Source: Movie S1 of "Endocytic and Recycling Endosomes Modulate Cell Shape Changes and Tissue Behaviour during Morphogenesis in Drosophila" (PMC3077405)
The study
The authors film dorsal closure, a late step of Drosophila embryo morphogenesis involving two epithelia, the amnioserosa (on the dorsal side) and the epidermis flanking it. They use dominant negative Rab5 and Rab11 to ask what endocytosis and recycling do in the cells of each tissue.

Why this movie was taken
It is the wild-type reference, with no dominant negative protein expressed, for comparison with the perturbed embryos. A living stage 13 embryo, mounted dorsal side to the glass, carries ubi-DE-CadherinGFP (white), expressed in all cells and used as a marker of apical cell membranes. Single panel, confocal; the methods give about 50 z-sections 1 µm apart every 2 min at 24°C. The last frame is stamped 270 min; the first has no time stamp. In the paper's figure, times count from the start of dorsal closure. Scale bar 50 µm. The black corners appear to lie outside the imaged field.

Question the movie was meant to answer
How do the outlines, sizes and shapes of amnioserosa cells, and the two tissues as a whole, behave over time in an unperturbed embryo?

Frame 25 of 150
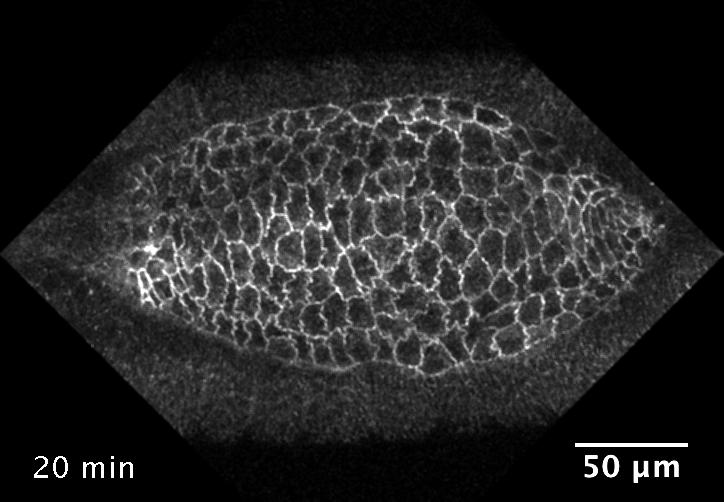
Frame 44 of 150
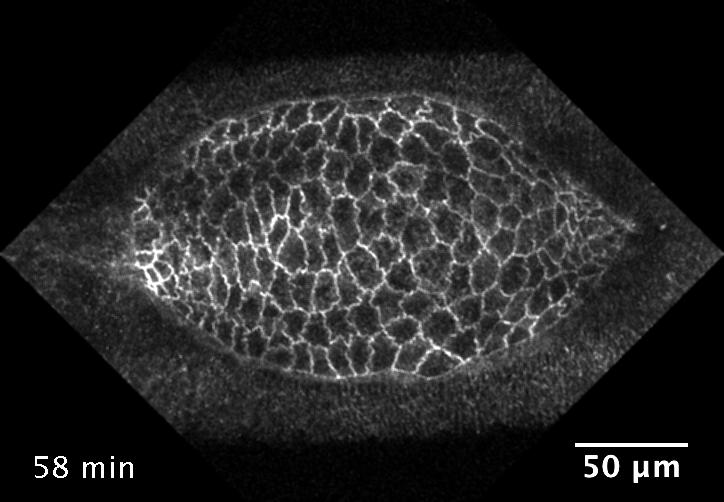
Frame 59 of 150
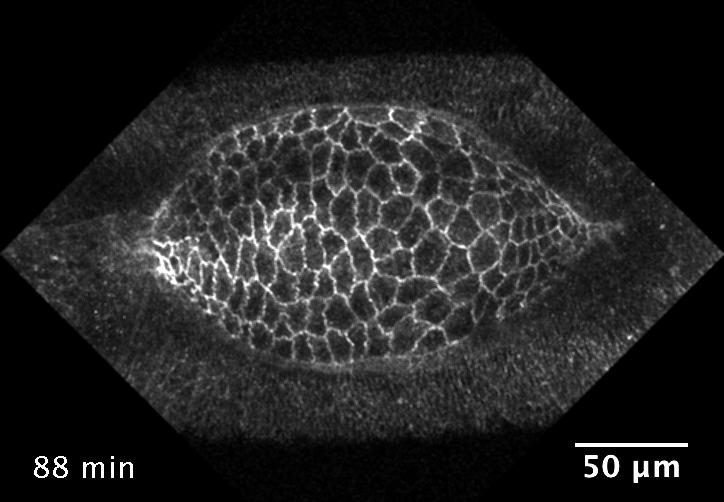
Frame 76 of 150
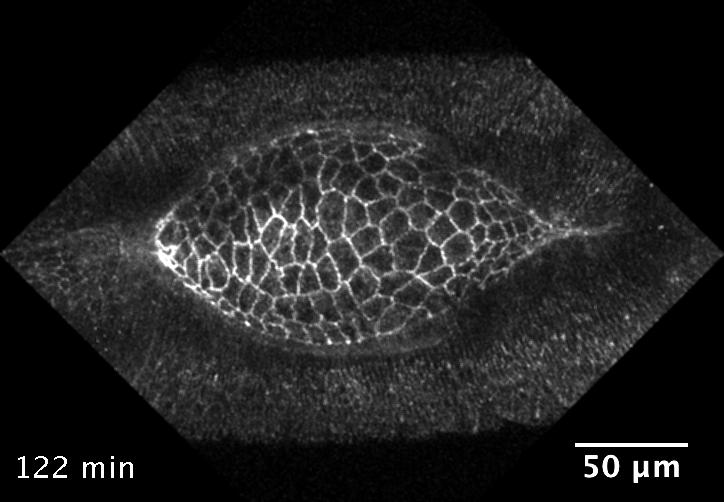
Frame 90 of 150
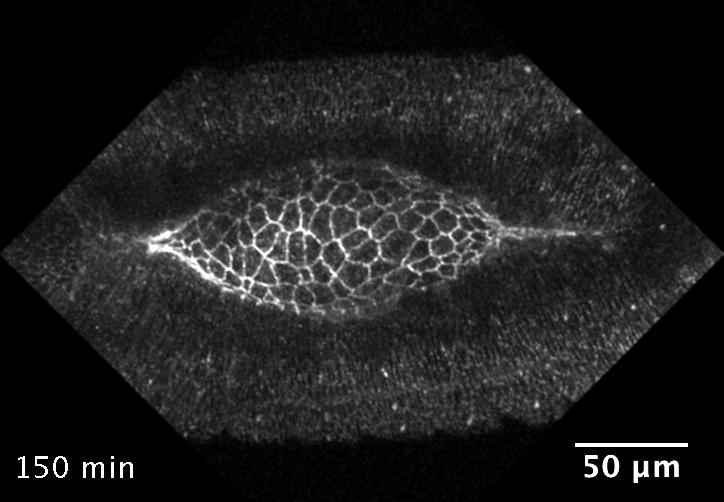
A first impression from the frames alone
Amnioserosa junctions lose their folds in two steps: first by stretching, then by real shortening. Contacts are strongly wavy to about frame 35 and mostly straight by frames 73-76. My measurements put the change in two phases. From about 40 to 60 min the apices enlarge (mean about 160 to 175 µm²) and vertices separate, so slack falls while contours lengthen. Then, as the sheet narrows, contours shorten faster than vertices approach. The first step needs no membrane removal and the second probably does. A Rab5 block could therefore affect only the later step. The order is measured in one embryo, and the trafficking cause is inference.

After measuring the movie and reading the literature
Amnioserosa contacts straighten; early stretching is not established
In a normal fly embryo the wavy borders of amnioserosa cells do straighten and later shorten, but following the same cells does not establish the claimed first step in which cells enlarge and pull the folds out.

Not testable here: true 3D length, tension and membrane removal. What follows is projected geometry in one wild-type embryo, with four other movies for comparison.

As dorsal closure begins, borders between amnioserosa cells are folded; by mid-closure they are straight. That is visible and stated in the source paper. The reader proposed two steps: cells enlarge and pull the folds out, then borders shorten.

Following the same contacts, fold excess falls from 6.3% at 38 min to 4.0% at 70 and 3.2% at 118. The second step is secure: contours lose about 17% from 60 to about 120 min.

The first step is not established. From 40 to 60 min only 32 of 79 tracked cells enlarged, and mean area, contour and vertex distance did not measurably change. Excess fell in 74 of 122 contacts, and 51 of those 74 shortened. By 70 min it was 57 of 82. The reader's area rise comes from pooling cells in a central box.

Several measurements go the reader's way. In the centre at 40-54 min, 24 of 36 cells enlarged and 17 of 36 fold-losing contacts lengthened, although the gain depends on the box and loses significance with coarser segmentation. The clearest enlargement, 54 of 79 cells, comes at 22-40 min; one segmentation shows little fold loss then, the other shows some. So early stretching may contribute, sooner than proposed.

Other embryos disagree. In wild-type S4 only 1 of 19 cells enlarged while folds disappeared. In S5, with Rab5DN in the epidermis, 30 of 40 enlarged at first and 27 of 46 fold-losing contacts lengthened. AS>Rab5DN movies S3 and S2 do not decide it. Across sets, contacts whose vertices separated most were not those losing most folding, though that test is noisy.

The paper's wild-type plot shows no enlargement before straightening; its Rab5DN plot shows area rising as membrane content drops. Figure S3 shows folds fusing into projections in both genotypes, another way to lose border length. Flattening would favour the tilted flanks, which do not gain.

Sumi and colleagues measured the same ratio and reported endocytosis-dependent loss of junction length, with Rab5DN straightness normal before contraction. I found no report of early stretching in unperturbed embryos, and this movie does not establish one. Faster 3D recordings of several wild-type embryos, started before contraction, would decide it.

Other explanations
(1) Stretch first, then shortening. About 15% as stated (40-60 min, all contacts away from the flanks); about 35% as a minor, embryo- or region-dependent contribution at about 20-55 min. For: centre of S1, S5 (-15 to +3 min: area +9.8% [2.9,17.7], vertex distance +3.4% [-0.4,7.1], contour +1.9%), S3 (vertex distance +4.2% [1.0,7.9], contour +2.7%, excess 6.5 to 5.0; but only 39 of 82 cells enlarged), coarse segmentation at 22-40 min. Against: whole-sheet null at 40-60 min, S4, box dependence. Contact by contact, gain in vertex distance does not predict fold loss: r between -0.14 and +0.34 in all sets tested. This test is weak because net changes are small and noisy.

(2) Regional redistribution: at 40-54 min the centre gains (+3.7%) while posterior third (-3.1% [-8.3,2.0]) and lower flank (-5.3% [-11.4,-0.3]) do not. About 45% as source of the central rise.

(3) Flattening toward the glass predicts most gain on tilted flanks; upper +0.3%, lower -5.3%. About 10%, not excluded without z-stacks.

(4) Sampling: pooling different cells in a fixed box, plus segmentation bias, inflates the 160 to 175 µm2 rise. About 50% for a good part of it.

(5) Fading or blur: about 5%; brightness steady and the fall survives smoothing and coarser segmentation.

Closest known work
PMC6291457 (Sumi 2018, opened) is nearest: same tissue, same ratio of vertex distance to path length; path 13.1 to 8.2 µm, vertex distance 12.3 to 8.05 µm over 110 min; endocytosis-dependent removal of excess; Rab5DN straightness similar to wild type (about 0.9) before contraction, decaying as contraction proceeds. So the second step, and a Rab5 effect mainly during contraction, are known. Different: it calls wild-type straightness nearly constant and reports no early stretch in unperturbed embryos.

PMC10775355 (opened): contour lengths, perimeter shrinking at constant rate, straightness rising to about 55% closure; starts at 11,000 µm2, so may miss an earlier phase.

PMC4656187 (keyword search inside, no match).

Only abstracts seen: PMC3174941, PMC3997421, PMC3208594, PMC9148979, PMC9385638.

Left as new: at most a few-percent, unproven early stretch contribution.

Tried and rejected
Pooled box means mix cells and were replaced by tracking. A combined run gave no output; seed sensitivity was run later: the whole-sheet result at 40-60 min stays without enlargement (area -2.6% [-4.8,-0.5]; contour -0.6%, vertex distance +0.1%), the central gain loses significance, and my statement that the 22-40 min enlargement leaves folds unchanged does not survive. Longer tracking windows gave the same null. Movie S2: folds fall with contour -11.6% and vertex distance -4.2% over 10-70 min, 59 of 79 fold-losing contacts shorter, but early frames are speckled and a later-starting track set gives vertex distance +4.3% [-0.8,9.8]; undecided.

